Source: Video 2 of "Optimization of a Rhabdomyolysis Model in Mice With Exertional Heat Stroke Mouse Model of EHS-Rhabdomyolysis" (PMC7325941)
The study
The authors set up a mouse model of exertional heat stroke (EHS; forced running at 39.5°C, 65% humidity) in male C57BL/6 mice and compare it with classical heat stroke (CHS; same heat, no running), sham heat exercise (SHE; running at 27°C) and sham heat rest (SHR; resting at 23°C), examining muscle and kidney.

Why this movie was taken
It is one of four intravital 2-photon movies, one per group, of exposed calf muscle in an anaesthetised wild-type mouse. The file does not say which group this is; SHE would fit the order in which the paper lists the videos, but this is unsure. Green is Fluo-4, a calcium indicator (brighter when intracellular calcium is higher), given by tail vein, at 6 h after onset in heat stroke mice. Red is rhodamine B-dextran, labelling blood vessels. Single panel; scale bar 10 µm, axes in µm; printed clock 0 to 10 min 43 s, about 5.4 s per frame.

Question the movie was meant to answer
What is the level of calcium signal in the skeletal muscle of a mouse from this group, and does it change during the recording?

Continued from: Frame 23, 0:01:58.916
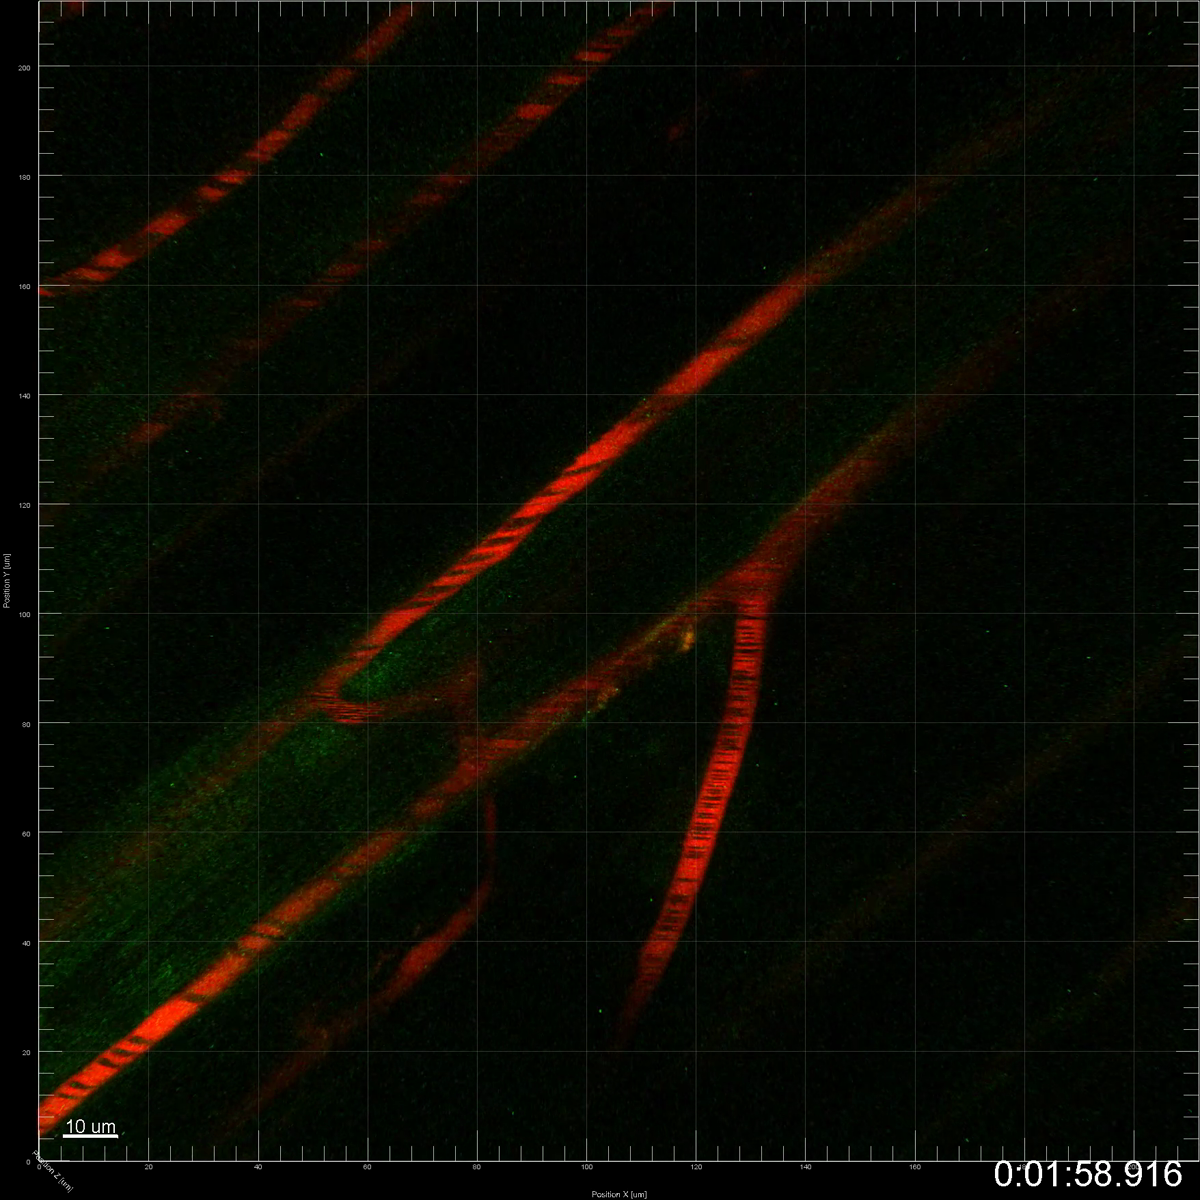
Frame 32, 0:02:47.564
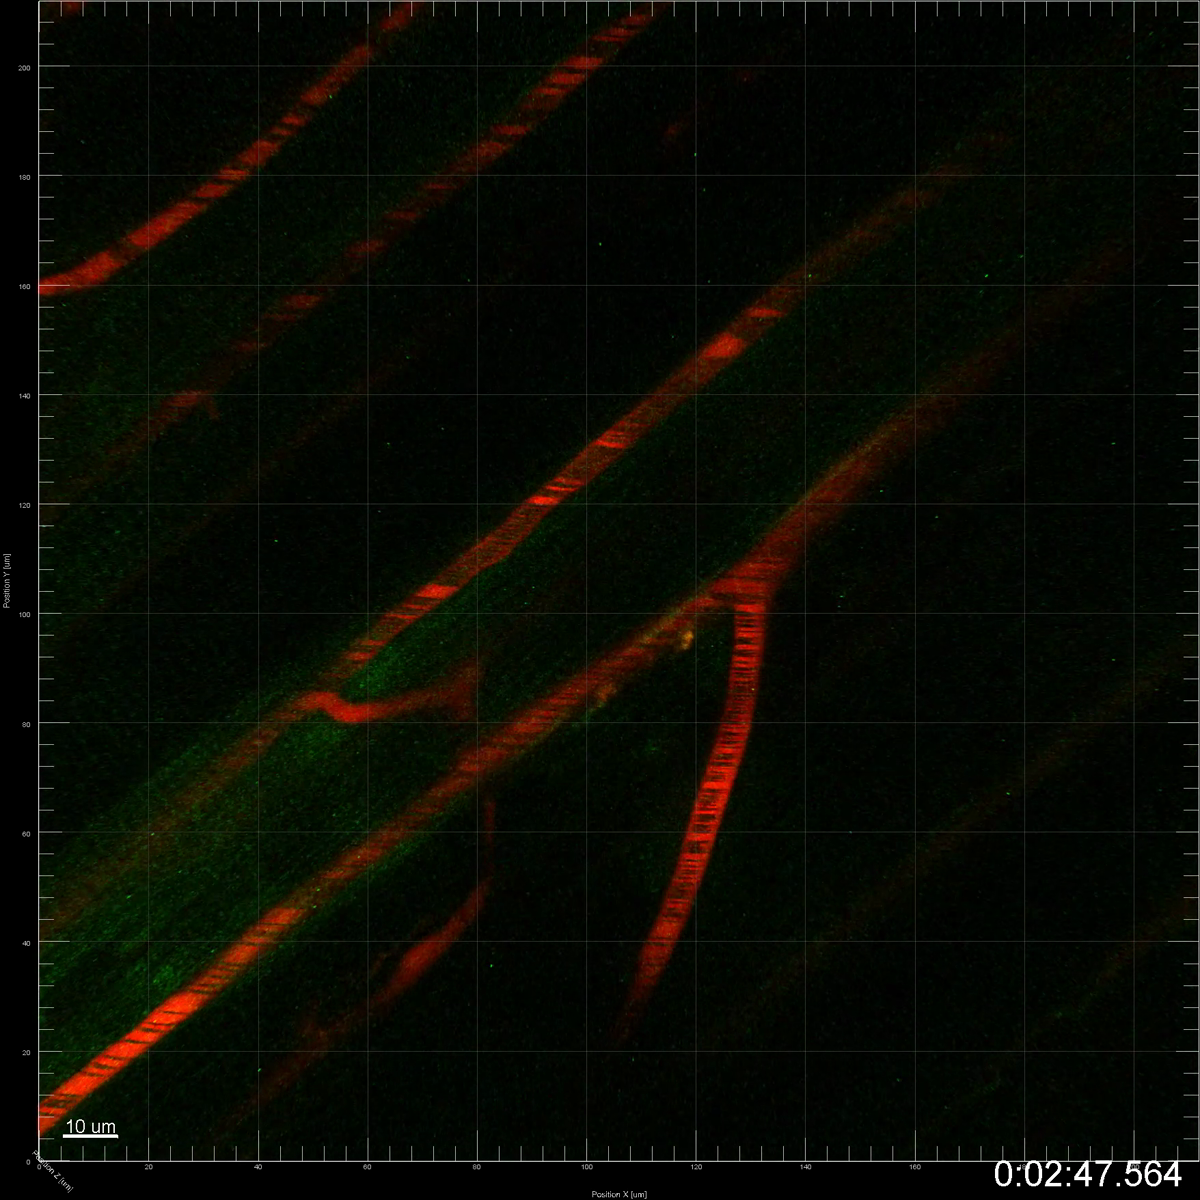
Blood slows in the short cross-branch joining the central and lower capillaries. It carries streaky cell shadows for most of the interval, then at 2:42 holds a smooth, blunt-ended plasma plug with a dark stretch behind it, and one scan later smooth plasma along its length. Fast cells smear into streaks, so a plug with a compact edge means its contents hardly moved during the scan.

The lower capillary changes at the same moment. From about 2:04 to 2:36 it is plasma-rich, but mainly beyond the cross-branch; the stretch nearer the steep side branch changes much less. Cells return there in the scan in which the cross-branch slows. The link was therefore probably either adding plasma to the lower vessel or drawing cells out of it (plasma skimming), though flow direction is unknown. Meanwhile the central capillary goes from well-spaced cells to a darker, crowded column with only a few plasma gaps, which fits less cell traffic leaving through the link, or a dense train arriving from elsewhere.

Fluo-4 in the brighter fibre has crept up about 4% more, without a wave or any step at these shifts, so brief local changes in red-cell supply do not visibly disturb calcium handling.

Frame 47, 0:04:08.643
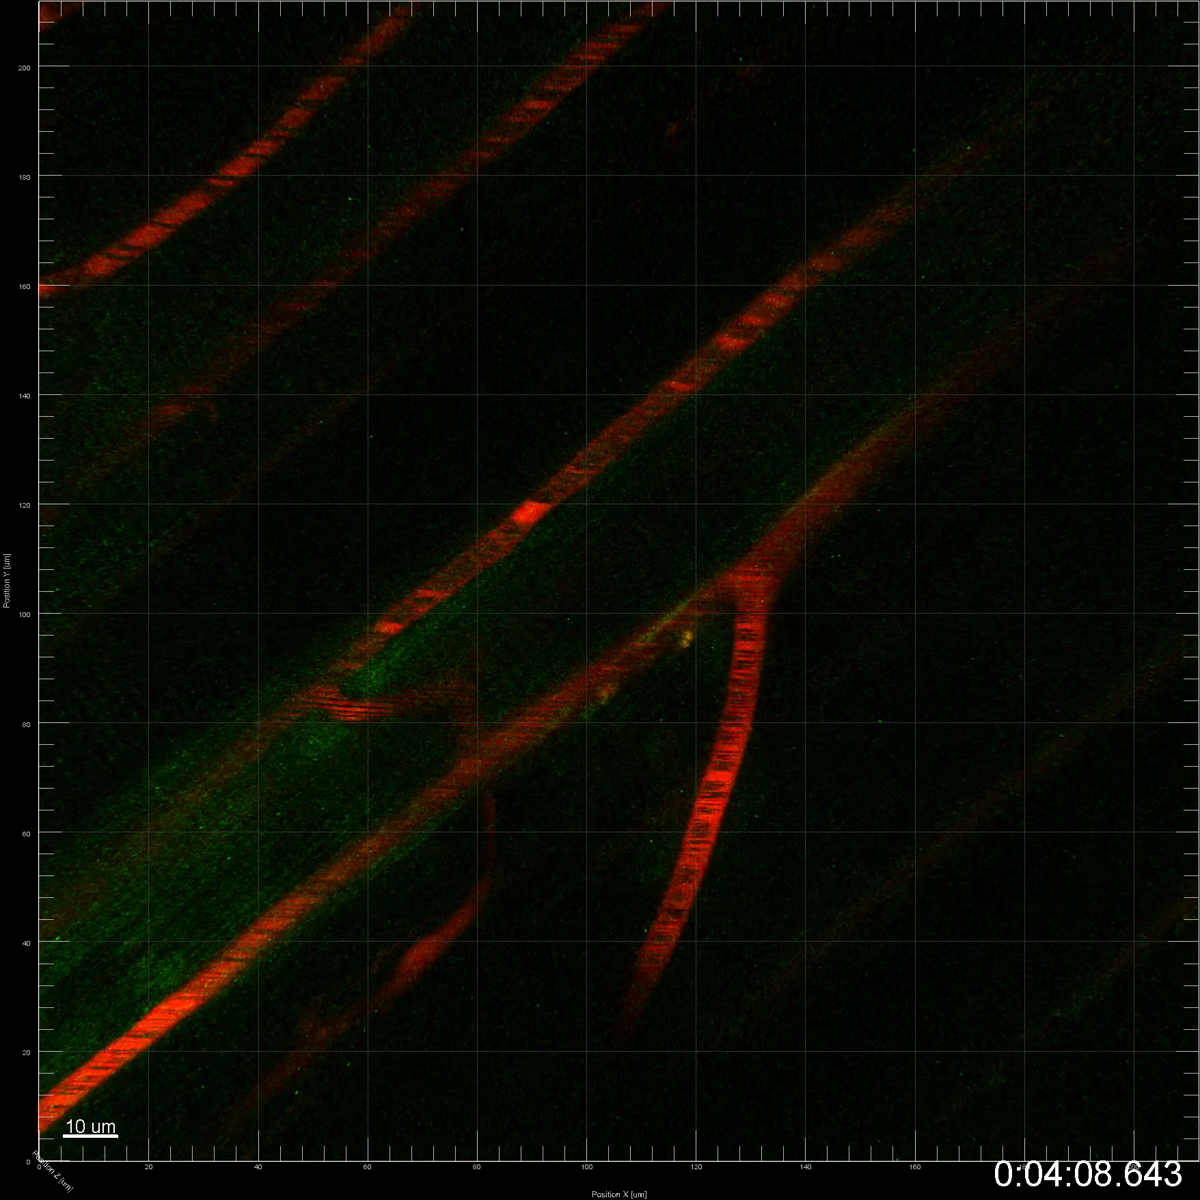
The short cross-branch runs slowly for about 80 s and then restarts. From 2:42 to about 4:03 it holds smooth plasma instead of streaks, broken by compact dark gaps and blunt plasma fragments at about 2:58, 3:09, 3:41 and 3:52. The gaps keep cell-like outlines, so cells there barely move during a scan, yet they are rearranged in the next scan, so the contents creep or move in fits rather than standing still. The gaps could be red cells, singly or in clumps, or a leukocyte. By 4:08 the branch carries repeated fine cell shadows again, so any obstruction was temporary.

The central capillary stays crowded with cells, broken by a few plasma gaps, even after cells re-enter the cross-branch, so the two vessels do not simply trade cells. The steep side branch stays striped apart from a short dark run followed along the vessel by smooth plasma at 3:20, and the lower capillary keeps flowing. The slowing is therefore confined to the link. A weak pressure difference between its two ends, or cells squeezing through it, could explain this.

Fluo-4 in the brighter fibre continues its slow, steady climb, now about 15% above its starting display level, with no step when the link slows or restarts. The darkest fibres do not follow.

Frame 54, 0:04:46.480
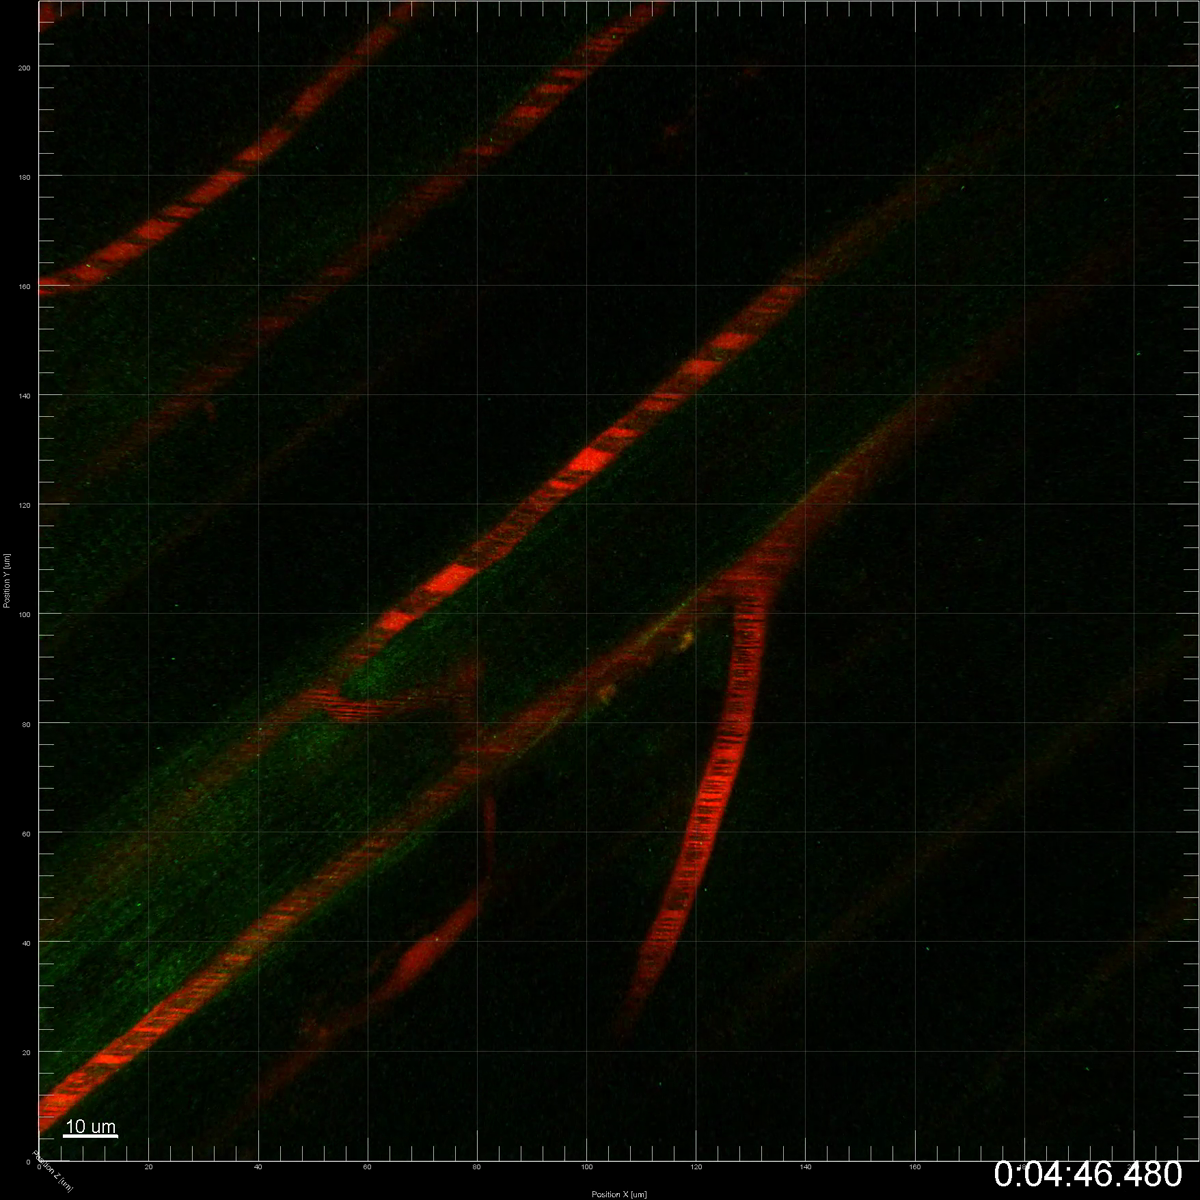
Red cells now keep passing through the cross-branch, so its slow spell was temporary. Streaked cell shadows persist there in every scan over 38 s, and the compact gaps do not return. The central capillary opens from a crowded column into cells separated by plasma gaps within one scan, and stays that way. This follows soon after the link restarted, so cells may again be leaving or mixing at their junction, though a change in upstream supply fits equally well.

The lower capillary briefly fills with almost smooth dextran at 4:30, mainly beyond the cross-branch, then carries cells again one scan later. The change at that junction suggests the link alters the cell content of the blood continuing along the lower vessel, much as in the earlier plasma-rich spell. Neither vessel loses perfusion for long.

Fluo-4 in the brighter fibre edges up about another 2%, in line with its slow trend, with no wave. The return of flow in the link neither halts nor reverses this climb, so the two look unrelated on this timescale.

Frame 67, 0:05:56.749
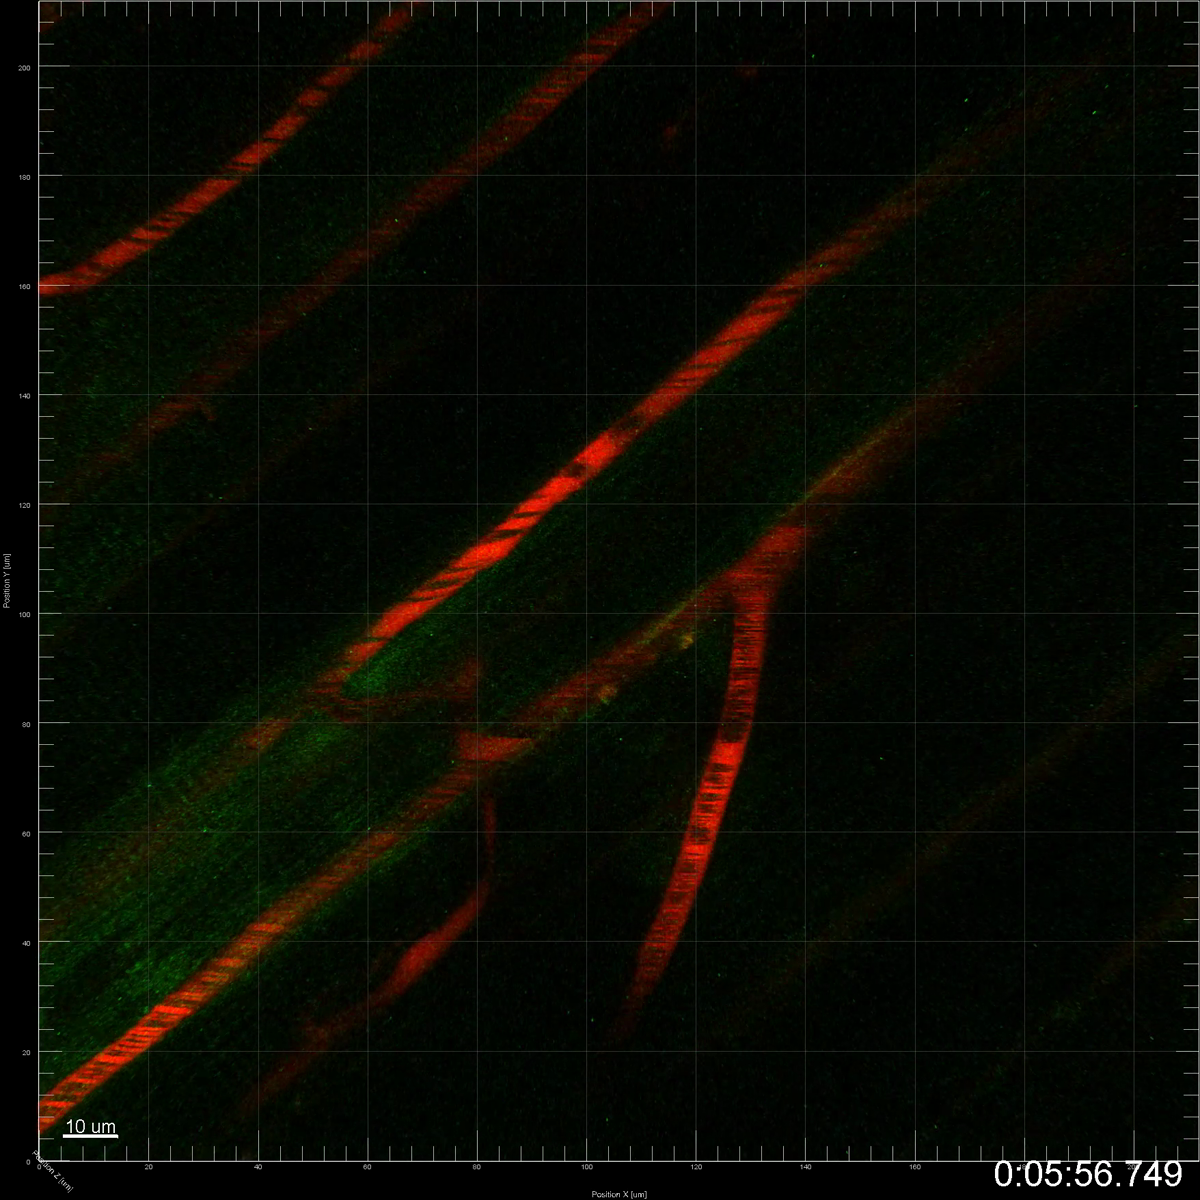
The central capillary shifts to a plasma-richer flow. By 5:08 its crowded cells have given way to long slanted shadows separated by dextran-filled plasma, and this pattern lasts to the end. Because shadow slant depends on cell speed relative to the scan, a change in flow speed may contribute alongside fewer cells. Two compact, rounded gaps now sit midway along it; they could be slower red cells or a leukocyte, and one scan cannot tell.

The cross-branch keeps streaked cells until 5:51, then darkens at 5:56. At nearly the same scan lines the steep side branch carries a short dark run, and both it and the lower capillary then turn to smooth plasma with a sharp edge. The vessel walls do not shift. A dense train of cells next to a plasma slug therefore probably swept through these connected vessels within a fraction of one scan, as expected of brisk flow. A similar matched pair appears at 5:19. The central capillary does not change to match, so simple trading of cells with the link again looks doubtful.

Fluo-4 in the brighter fibre gains about another 2%, with no wave, while the darkest fibres stay flat. The climb remains gradual and unrelated to these fast changes.

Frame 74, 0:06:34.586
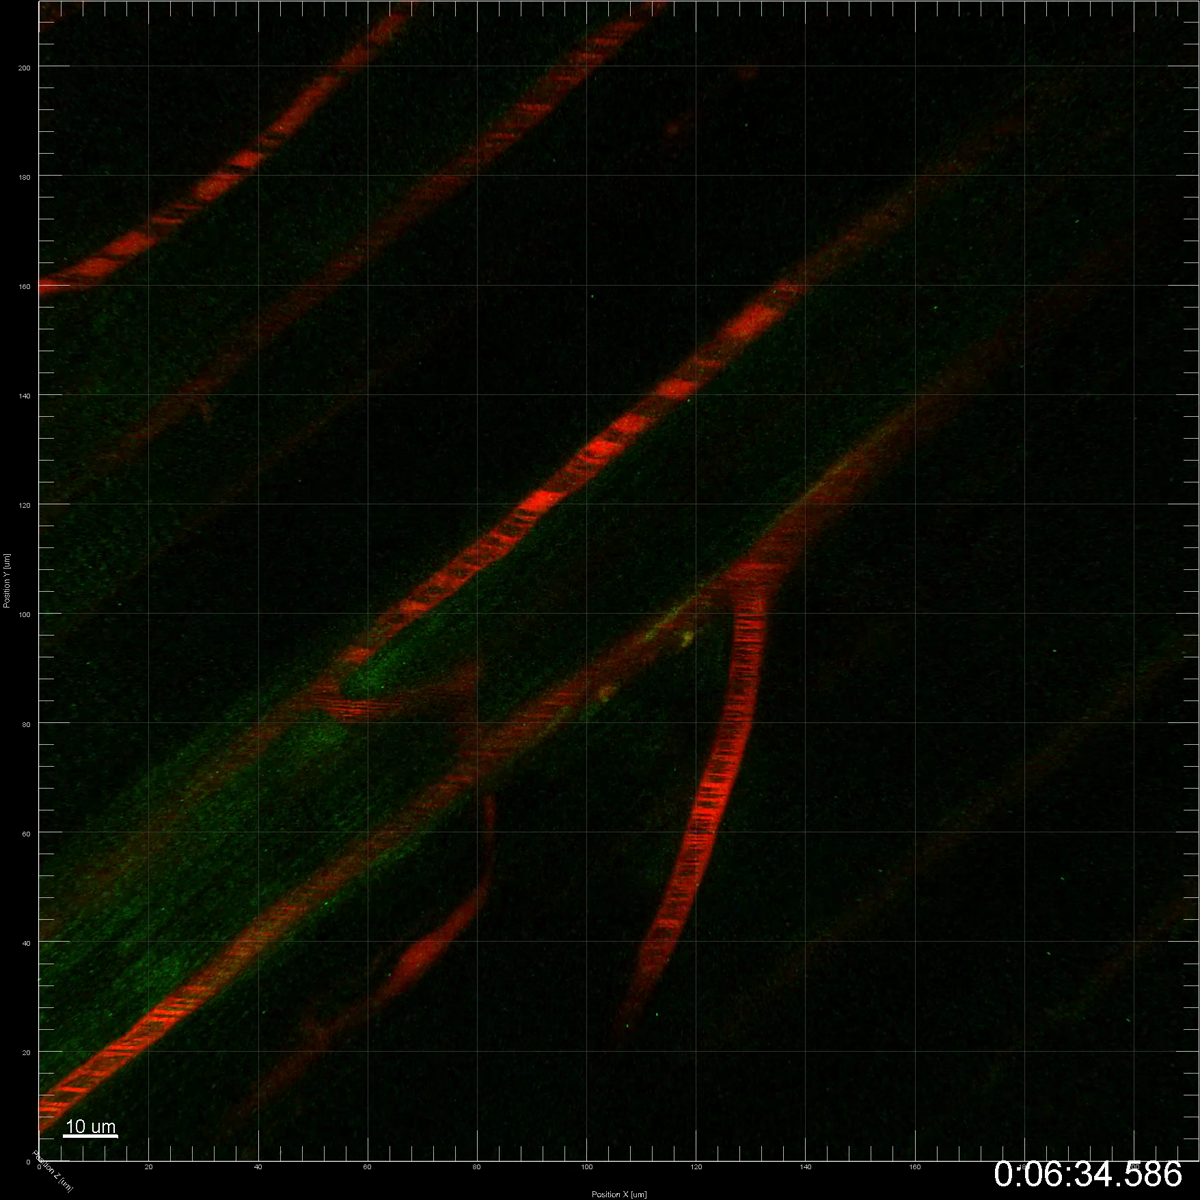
The central capillary goes back to a cell-rich flow. Long slanted shadows with broad plasma gaps persist until 6:07. The two rounded gaps are gone within one scan, but another appears at 6:12 among compact, unstreaked cells, so flow here probably slows briefly from time to time rather than being blocked. By 6:18 closely spaced, flatter shadows replace them, and they last to the end with short plasma gaps. More cells, a faster flow or both would produce this. The cross-branch carries streaked cells again by 6:02, so its darkening was a single passing event.

The matched steps recur at 6:18. The steep side branch shows a short dark run beside bright plasma, and the lower capillary shows the same sequence on nearly the same scan lines while the vessel walls stay in place. This fits another cell train and plasma slug sweeping through both connected vessels within tens of milliseconds, better than a breath or twitch would.

Fluo-4 in the brighter fibre stands about 20% above its starting display level, barely changed over this interval and with no transient, though a twitch-length pulse could be missed.

